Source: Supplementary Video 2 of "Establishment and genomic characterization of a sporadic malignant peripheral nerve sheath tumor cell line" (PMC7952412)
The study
The authors derive a cell line, called 2XSB, from a human malignant peripheral nerve sheath tumor (a Schwann cell-lineage cancer) of a patient without neurofibromatosis type 1, and characterize its morphology, growth and genome.

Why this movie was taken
It is part of the basic description of how 2XSB cells behave in culture; no drug or genetic treatment is described for it. It is a single panel combining a transmitted-light channel (grey, overall cell morphology; the methods call it brightfield) with a fluorescence channel for labelled nuclei (shown in orange; the nuclear label is not named). Cells were filmed with a 20x objective in a temperature-, humidity- and gas-controlled chamber. The methods give one image every 7 min for 24 h; the file has 171 frames, so it may not cover the whole recording. No clock or scale bar is visible in the first and last frames.

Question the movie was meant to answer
How do individual cells and their nuclei behave over time, including movement and any division, and does this differ between cells in the field?

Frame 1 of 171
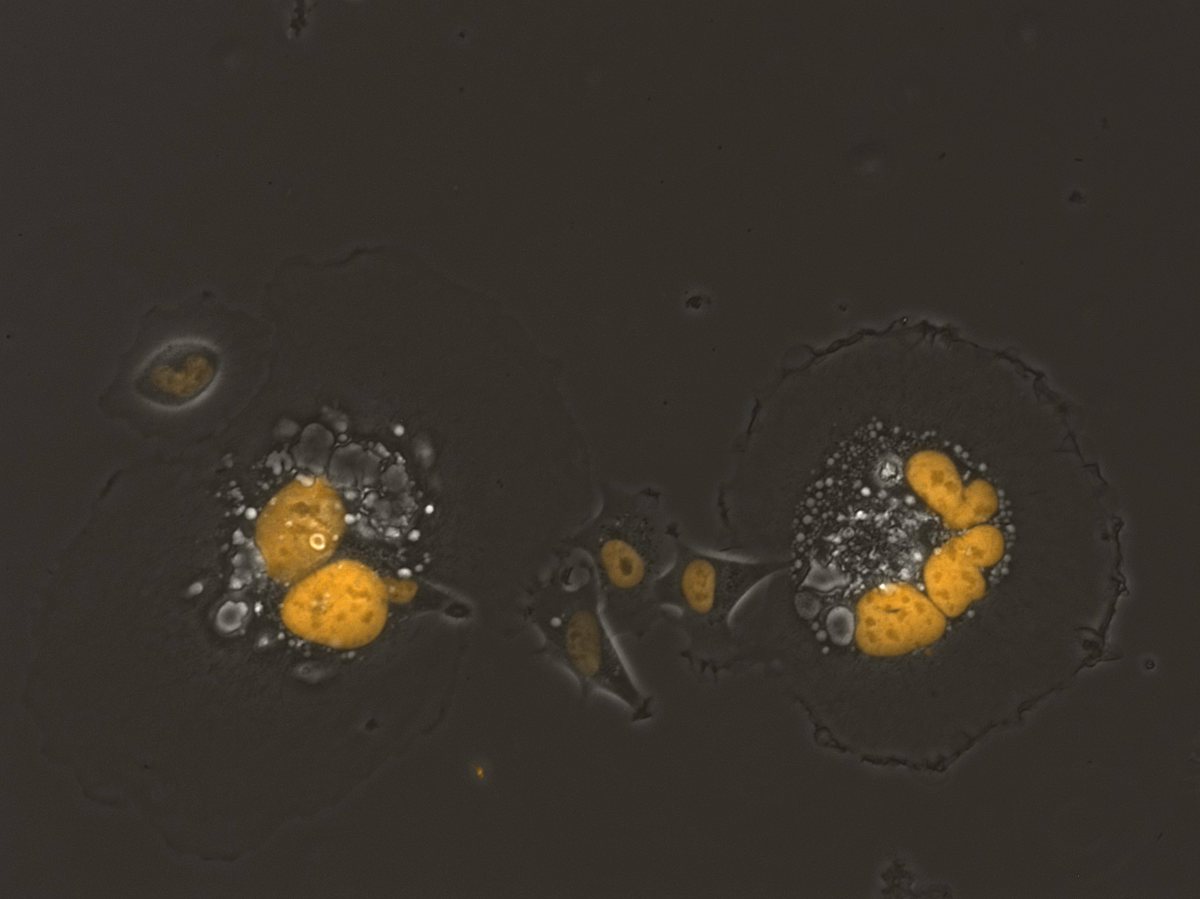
This tumor culture holds two very different kinds of cell side by side, and the movie asks whether they move and divide differently. Two giant cells are spread flat, while a few small cells, each with one compact nucleus, lie mostly between them. Several of the small cells are angular or drawn out into processes, in keeping with a Schwann-lineage tumor; one beside the left giant is thicker and partly rounded.

The left giant holds two huge nuclei, each covering roughly four to five times the area of a small cell's nucleus. The small, dim nucleus touching the lower one has its own tapering process pointing away from the giant, so it probably belongs to a slender cell overlapping the giant rather than being a nuclear fragment. The right giant carries several lobed nuclei in an arc around a granular center, probably the centrosome and Golgi region. Dark, unlabelled patches inside the nuclei are probably nucleoli, and together with smooth nuclear outlines they indicate interphase; no mitotic figure is evident. Such nuclei probably carry extra genomes, through failed cytokinesis, DNA re-replication or cell fusion, but one frame cannot tell which.

Vesicles, vacuoles and possibly lipid droplets crowd around the giants' nuclei, suggesting heavy storage or degradation. A broad, thin lamella surrounds each center, and the right giant's margin is folded into ruffles, where actin normally drives protrusion and retraction. A small cell's process reaches this giant, but whether they merely touch is unclear.

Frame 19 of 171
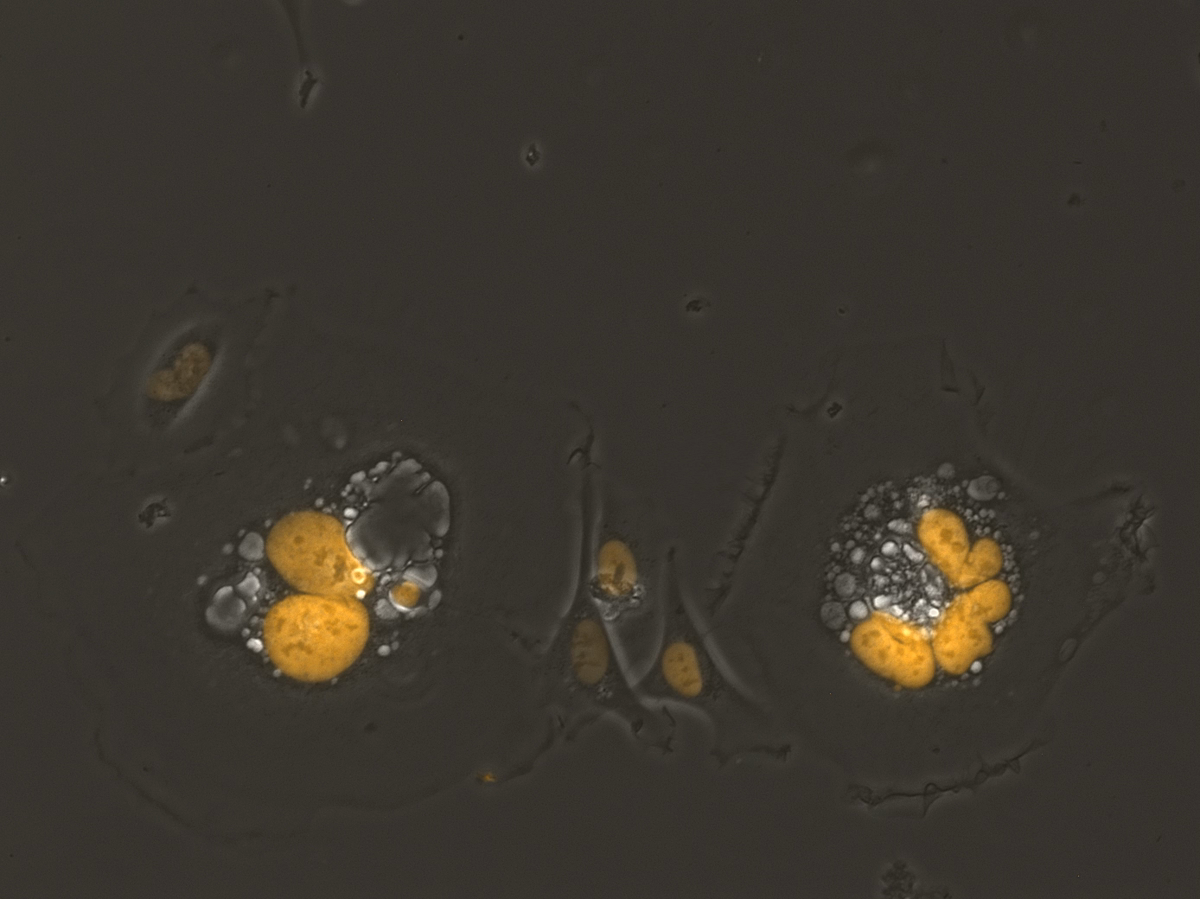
The giants are reorganizing their interiors while staying in interphase, and no cell has divided over roughly two hours. In the left giant, many of the vacuoles beside the upper nucleus give way to one very large vacuole, most simply by fusion, though swelling could contribute. The slender cell overlapping this giant shortens its outer process, and its nucleus, which adjoined the giant's lower nucleus, becomes rounder and now sits apart among vesicles. Whether this cell lies over, under or inside the giant is not resolved.

The right giant's vesicles enlarge and its perinuclear mass becomes more compact, while its nuclei shift together and keep their arc, as if held by a shared cytoskeleton. Its nearly circular margin becomes uneven, with ruffles concentrated on the far side and below, suggesting emerging polarity.

The small cells reshape more freely: one loses its visible process toward this giant and turns lengthwise. A granular clump lands on the middle one and stays beside its nucleus, either stuck on or engulfed. The thicker cell beside the left giant has flattened and lengthened, so it was not rounding for mitosis.

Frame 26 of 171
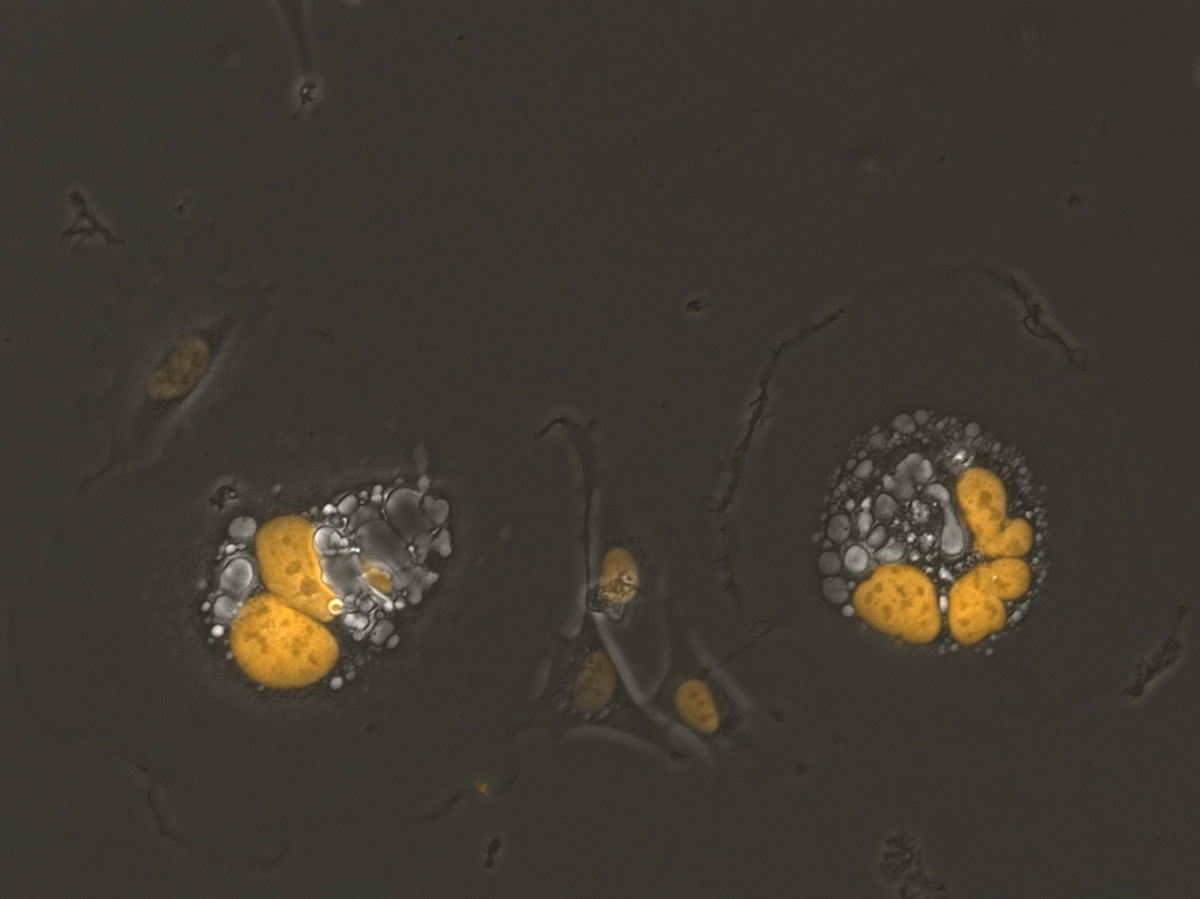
The giants keep remodeling their vacuoles without entering mitosis. In the left giant, the single huge vacuole lasts most of the interval, then gives way late to a cluster of irregular compartments, so it was a transient state; fission, partial emptying or collapse could each explain this. Vacuoles now indent the upper nucleus, showing how readily it deforms, and the slender cell's nucleus overlaps them, close to that nucleus.

In the right giant, small bright vesicles in the center give way to fewer, larger and elongated vacuoles, consistent with fusion. A gap opens between two of its nuclei, but the arc holds.

This giant's margin rounds up, pulls in sharply on the side facing the small cells, then spreads again within minutes. Ruffles move around the perimeter, so the polarity I suggested earlier was short-lived, although nuclei and margin shift modestly away from the earlier lower ruffles. The small cells largely stay in place and do not divide; a fine thread now extends from the nearest toward this giant, perhaps a process or retraction fiber.

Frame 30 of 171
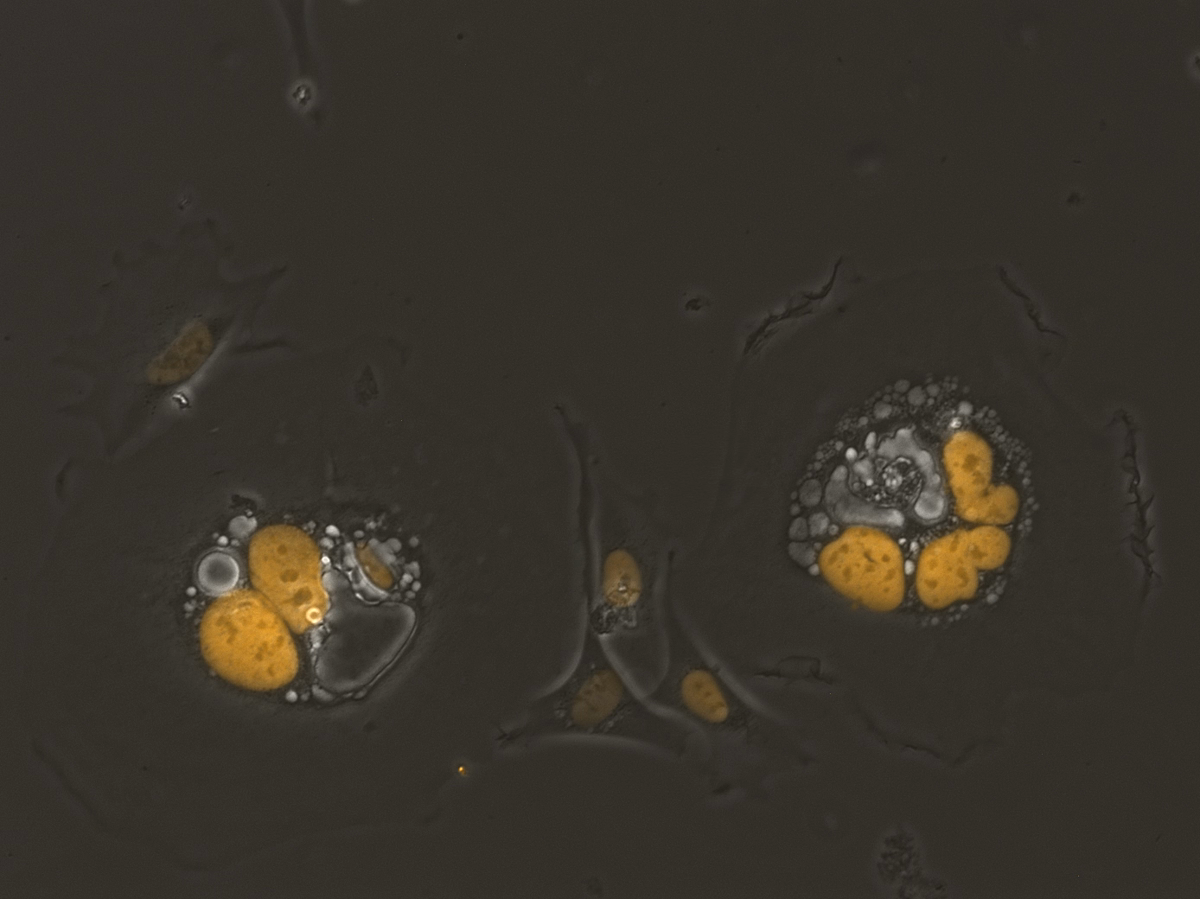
Both giants keep merging their vacuoles. In the right giant, separate vacuoles join over about half an hour into broad, curved compartments that wrap around the granular center. If this is the centrosome region, as I guessed, microtubule motors may be gathering membranes there.

The left giant's irregular compartments give way within one frame, at the end, to another huge vacuole, while those on the opposite side round up into one sphere. This recurrence suggests repeated fusion and breakup rather than steady swelling. The overlapping slender cell's nucleus now sits well away from the upper nucleus, ringed by vesicles; the churning vacuoles may be pushing it aside, or the cell may be moving on its own.

The right giant's nuclei and center shift together toward the small cells and upward, mostly in the first step, as its far lower margin pulls in and ruffles form near the small cells. Uneven pulling on the substrate could explain this. The left giant's nuclei also drift, away from the small cells, whose own nuclei barely move. The fine thread has gone, and no cell divides.

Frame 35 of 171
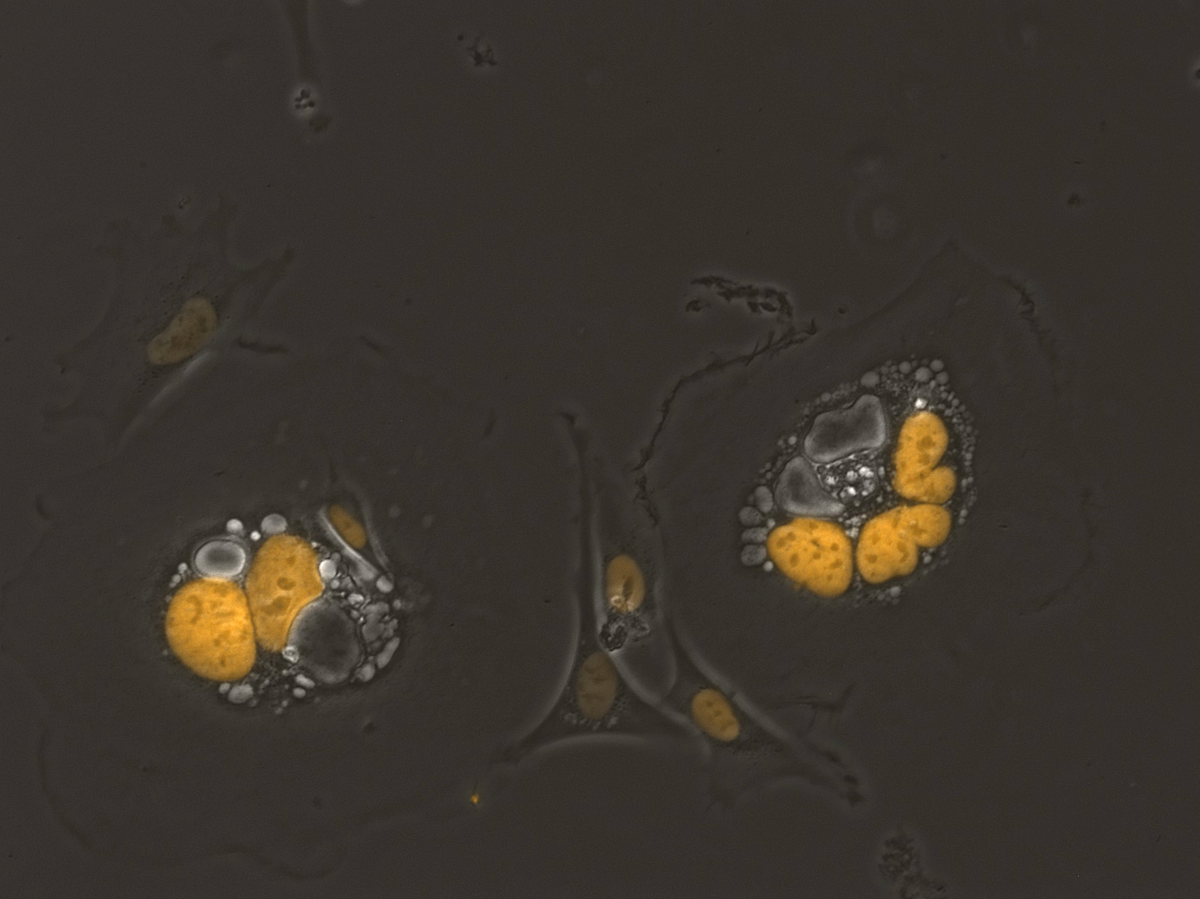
The right giant is now moving as a whole, toward the small cells and upward. Its ruffled margin advances on that side while its far margin pulls in, and the nuclear arc follows over about 35 minutes. The once-round perinuclear mass is drawn toward a triangle, probably by uneven actomyosin tension. Its curved vacuoles briefly join around the granular center, then resolve into two large compartments; the center now lies closer to the nuclei.

The left giant's huge vacuole splits or partly empties within one frame, lasts mainly as one sphere, then turns irregular while still denting the upper nucleus.

The slender cell overlapping this giant slides to the perinuclear edge within one frame of the vacuole's splitting. Its spindle-shaped outline is now complete around its nucleus, which is dim like those of the other small cells, so it is an intact neighbor. It may have crawled there or been displaced as the vacuoles rearranged.

The other small cells mostly hold position, and none divides.

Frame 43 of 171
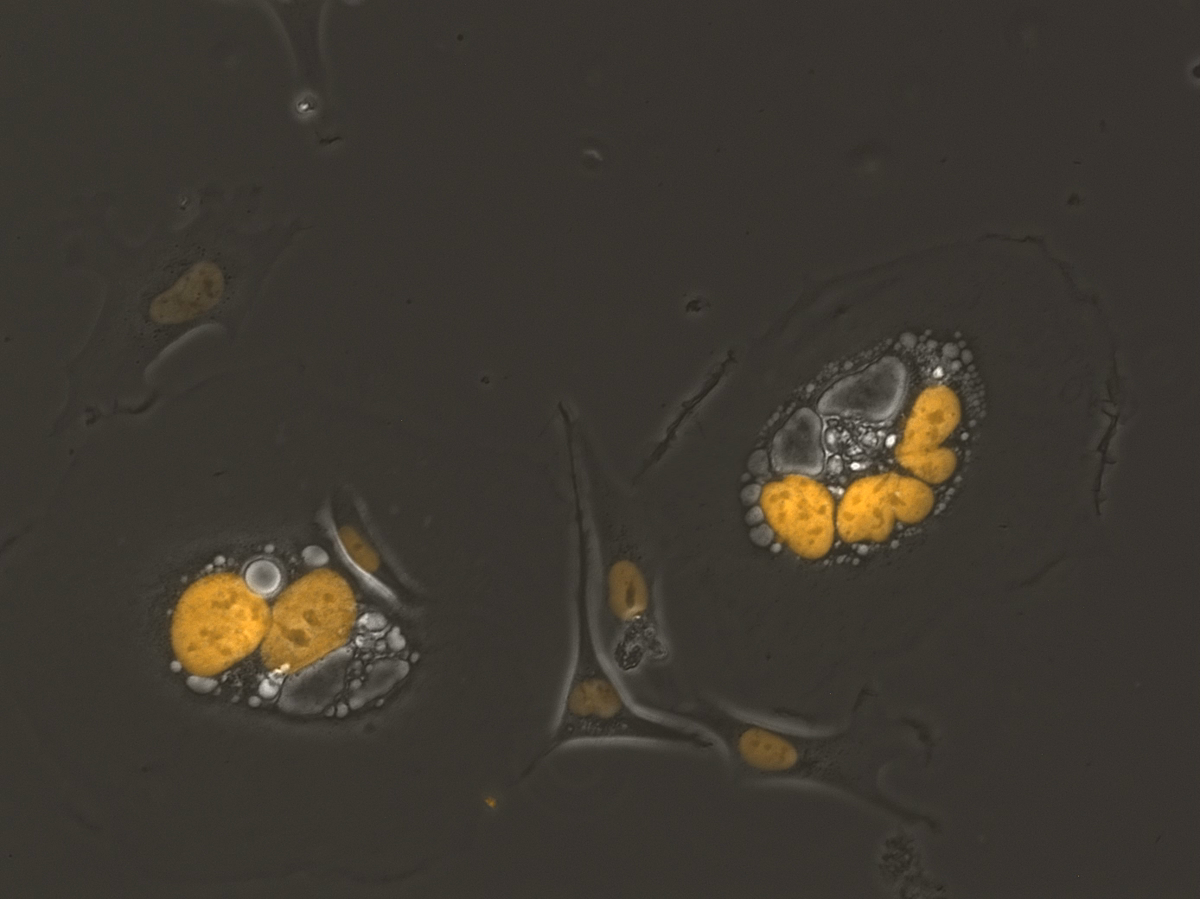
The small cells now show their independence: one is migrating while another probably enters mitosis. The lower right cell spreads a broad lamella beneath the right giant, and its nucleus follows over roughly 55 minutes. The triangular cell beside it narrows with deeply concave margins. Its nucleus, steady until then, loses about a fifth of its area in the last frame and becomes notched, while its label turns brighter and about twice as uneven. Shrinkage with patchy, brighter label is what condensing chromatin would give, so this is probably prophase.

The right giant's ruffles leave the side facing the small cells, sweep over the top and reach the far side. Its nuclei rise with them and the gap in the arc nearly closes. Its two large vacuoles persist, while pale compartments enlarge in the granular center.

The left giant's nuclei turn side by side, and the dented one smooths out as the irregular vacuole flattens into compartments below, so the dent was elastic. The slender neighbor stays at the perinuclear edge. Nothing has divided yet.

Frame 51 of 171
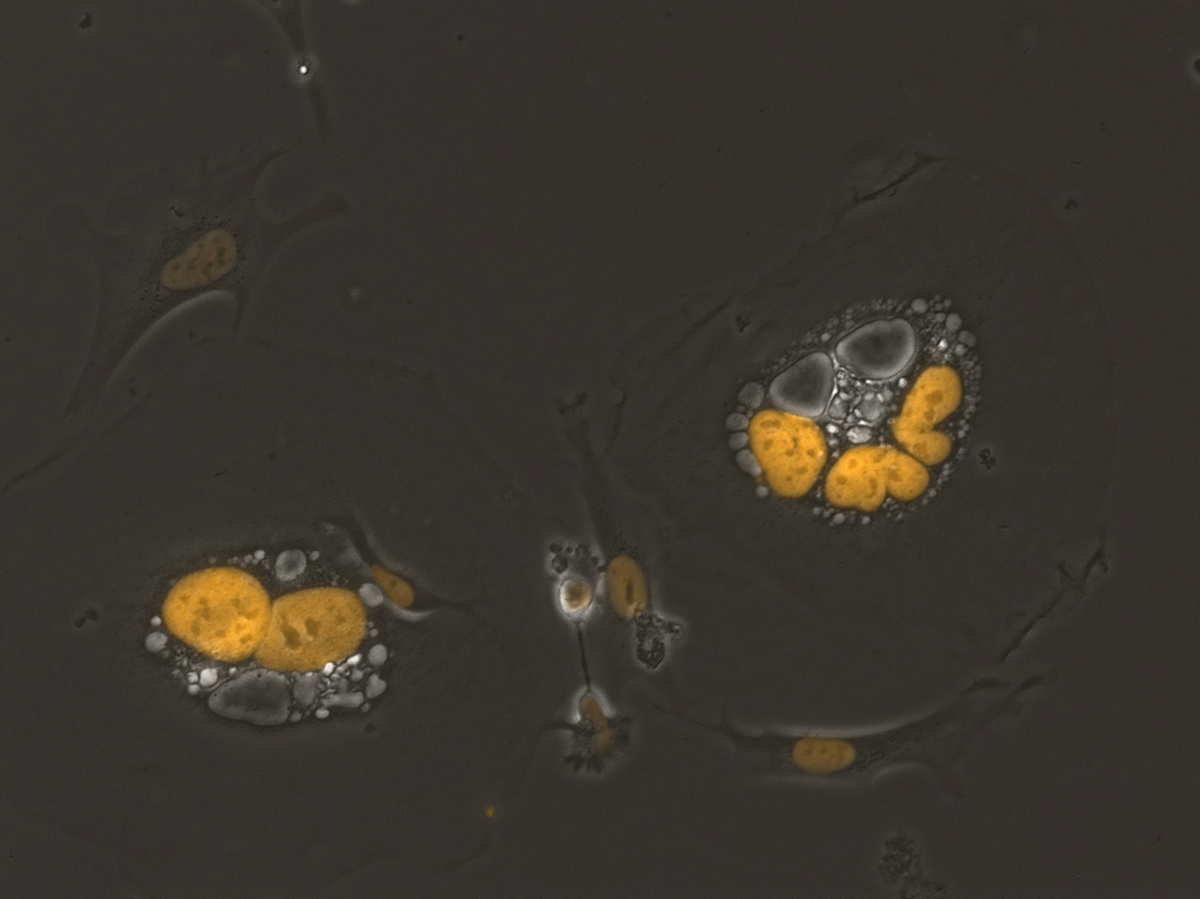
The triangular small cell divides, the first division in this movie, while both giants stay in interphase. Within one frame the cell draws in its body, leaving thin fibers along its former processes, and soon becomes a bright sphere with condensed chromatin. In other cells, adhesion loss, cortical actomyosin and osmotic pressure drive this rounding, making room for the spindle.

About 35 minutes after the triangular stage, and within half an hour of rounding, two separated chromatin masses lie in an elongated, pinched cell. It splits along its former long process, perhaps because retraction fibers oriented the spindle, as they do in other adherent cells (PMC7614879). By the end, two similar-sized daughters, each with one nucleus, remain joined by a thin intercellular bridge, so abscission is not yet shown. Blebs or ruffles crowd their outer ends, and the lower daughter begins to flatten.

The lower right cell keeps migrating beneath the right giant. The giant's own nuclei drift upward, still smooth and lobed.

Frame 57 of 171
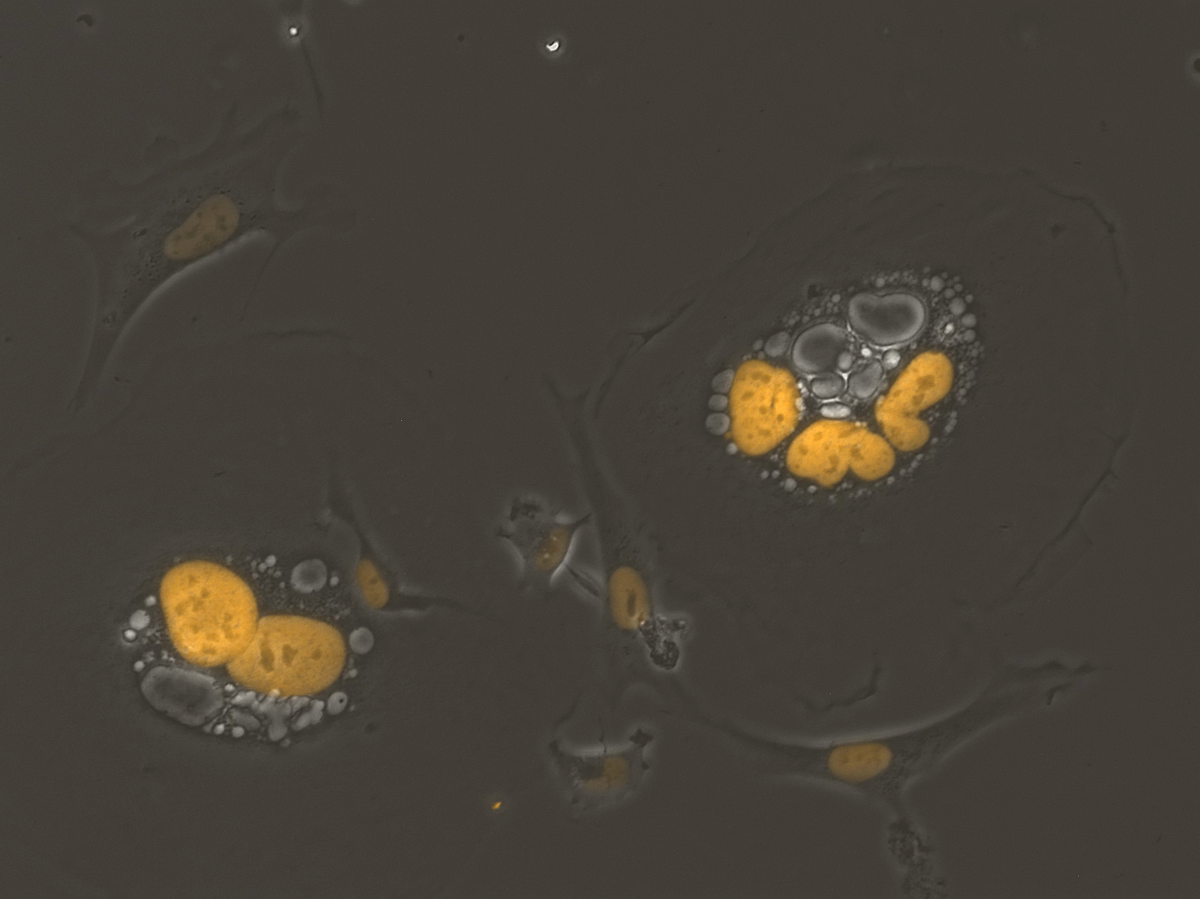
The division is finishing: the two daughters crawl apart and the bridge between them breaks. It stays straight and taut for about a quarter hour; in the next frame its middle is lost, leaving a curved, slack strand below the upper daughter and a short stub on the lower one, which persists. In other cells ESCRT-III cuts the bridge, and pulling alone can break it when adhesion returns (PMC5823655); this movie cannot tell which acted. Ruffles at each daughter's outer end lead as the rounded cells spread, so adhesion is returning as they enter interphase. The upper daughter keeps a short process toward its neighbor, perhaps a trailing fiber or part of the bridge.

The right giant's ruffles again travel around its margin, while its nuclei shift upward and toward the small cells. Gaps open in the nuclear arc as pale compartments swell or fuse at its center. The left giant's nuclei turn to a slant and drift away from the slender cell, whose nucleus now lies clear of the perinuclear edge. The lower right cell keeps migrating and extends a process toward the granular clump below.

